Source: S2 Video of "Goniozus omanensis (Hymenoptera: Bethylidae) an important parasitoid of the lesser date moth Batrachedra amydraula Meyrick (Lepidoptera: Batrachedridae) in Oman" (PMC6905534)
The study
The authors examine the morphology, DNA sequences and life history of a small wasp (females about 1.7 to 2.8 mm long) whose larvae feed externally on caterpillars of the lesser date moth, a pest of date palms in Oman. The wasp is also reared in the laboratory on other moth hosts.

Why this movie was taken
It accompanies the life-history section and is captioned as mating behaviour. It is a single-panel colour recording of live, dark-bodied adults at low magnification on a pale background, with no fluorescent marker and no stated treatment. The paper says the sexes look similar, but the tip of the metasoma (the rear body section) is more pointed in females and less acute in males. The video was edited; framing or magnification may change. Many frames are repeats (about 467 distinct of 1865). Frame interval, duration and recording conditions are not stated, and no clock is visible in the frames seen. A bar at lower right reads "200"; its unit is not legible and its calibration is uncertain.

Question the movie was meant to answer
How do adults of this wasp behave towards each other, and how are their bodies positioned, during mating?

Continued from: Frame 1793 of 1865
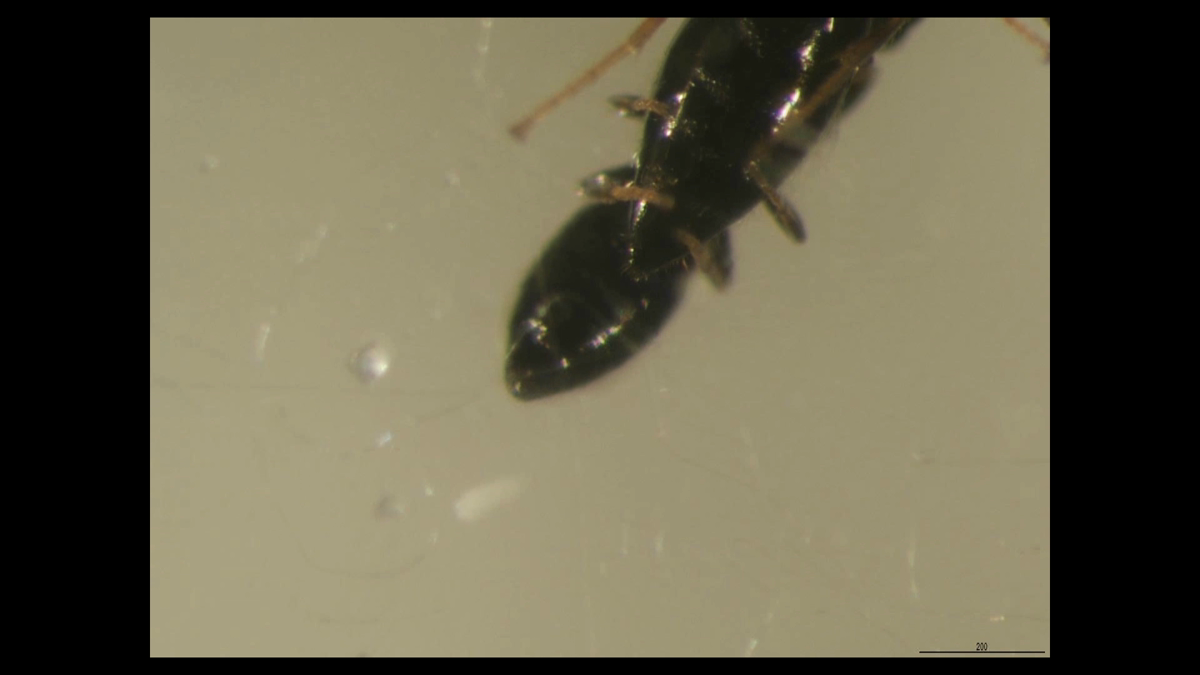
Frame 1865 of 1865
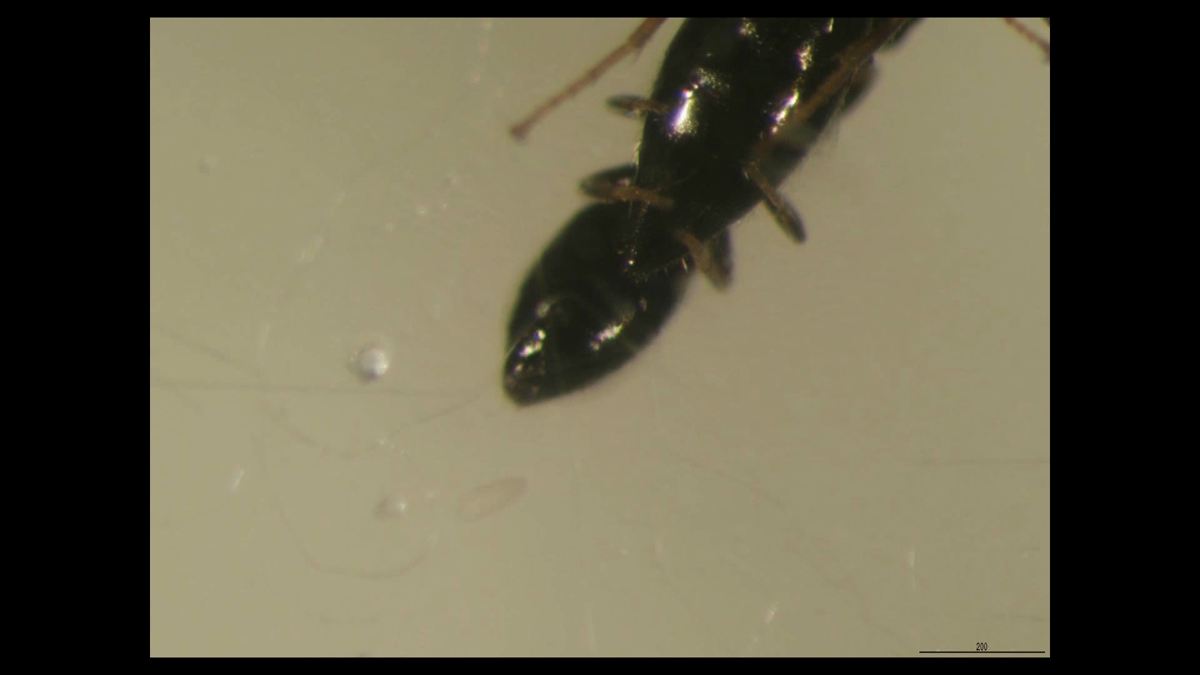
The pair ends the movie still clasped and uncoupled, while the second wasp makes one small movement at its genital end. Its last segments shift early: the highlight near the blunt tip broadens and moves while those on the partner stay the same, so the cuticle there has probably tilted or telescoped. The tip then reaches very slightly farther back and looks squarer, with no distinct knob, parted points or new curl. Muscles of the last segments, working against abdominal pressure, are probably adjusting the withdrawn genital capsule. The later brightening on the partner comes with a lighting change, so it isn't evidence of movement.

The rear tarsi remain hooked around the partner's tapering end, and its visible foot stays planted. Across the movie, the leg clasp outlasts every curl and eversion, so the legs, not the genitalia, keep the bodies in line. Whether sperm passed during the long curl, and whether this final hold is rest or guarding, remains unresolved.

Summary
The system is a clasped pair of *G. omanensis*. One wasp's legs hold its partner while metasomal muscles bring its genital end to the partner's tip or take it away. Times are frame numbers, since no clock or interval is given and repeated frames prevent real durations.

The clasping wasp is tightly curled at frame 1, loosens from about 101 and has straightened by 125 with a brownish genital knob exposed, which it draws in by about 150. It curls again by 253. Its genital end first lies exposed beside the partner's tip (about 345–533), then closes against it (about 553–805) while the rear grip shifts. The bend loosens from about 821, and the metasoma swings out at about 861 with the knob everted again. No curl is seen afterwards. The genital end instead pushes out repeatedly while free: at 1141–1181, from about 1317 to 1349, from about 1441 to 1497, and most widely at 1757–1777. In these later exposures it parts into two points. The pair is still clasped at 1865.

The partner keeps its feet planted and does not visibly resist. The two-pointed knob makes the clasper very probably male and the partner female, though neither sex is confirmed. In Hymenoptera generally, muscles from the ninth abdominal sternum protract and retract the genitalia [PMC10588719]; abdominal pressure may help here.

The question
The movie answers this partly. The adults align along the body axis, facing the same way. The clasper hooks its tarsi over both sides of the partner's metasoma and extends its own metasoma beyond the partner's tip (1197, 1489). It curls that end toward the partner and seats it against the bristly tip (1–97, 553–805), the best candidates for genital coupling, then releases the curl but not the legs (861–1865). A single antenna moves beside the partner's waist, especially around 289–541 and 805–1261.

Approach, mounting, dismount and most of both front bodies are not shown, and genital union and sperm transfer remain hidden. The partner's body lies nearer the camera, which would fit a clasper on its back viewed from below, or one underneath viewed from above. "Mounted" in my notes was therefore an inference.

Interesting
1. The leg clasp outlasts every curl. It could be guarding after mating or holding between attempts; I am confident of the pattern, not its function. Film whole encounters with a clock, check females' spermathecae after pairs are separated at set stages, and vary the presence of rival males. At least one other wasp is probably nearby: an antenna tip shows at the edge of the view in the first frames and again when the view widens from about 1300, but no reaction is visible.

2. Both curls end with the genital knob already everted, and the clasper then exposes it at least four more times while uncoupled. The first two exposures fit withdrawal from the partner; the later ones could be preparation, a missed coupling or recovery. I am fairly sure it is a male capsule, because paired points spread around a brownish centre; telescoped end segments are the alternative. High-magnification side views, and dissection of pairs frozen during protrusion, would test this.

3. The antenna swings while the genital end is being positioned, is nearly still while it is seated, and swings again as the curl is released. It may court or sense the partner, but I have low confidence because its ownership and contact are unclear. Score antennal strokes against seating in full-body video, then compare males with intact and shortened antennae.

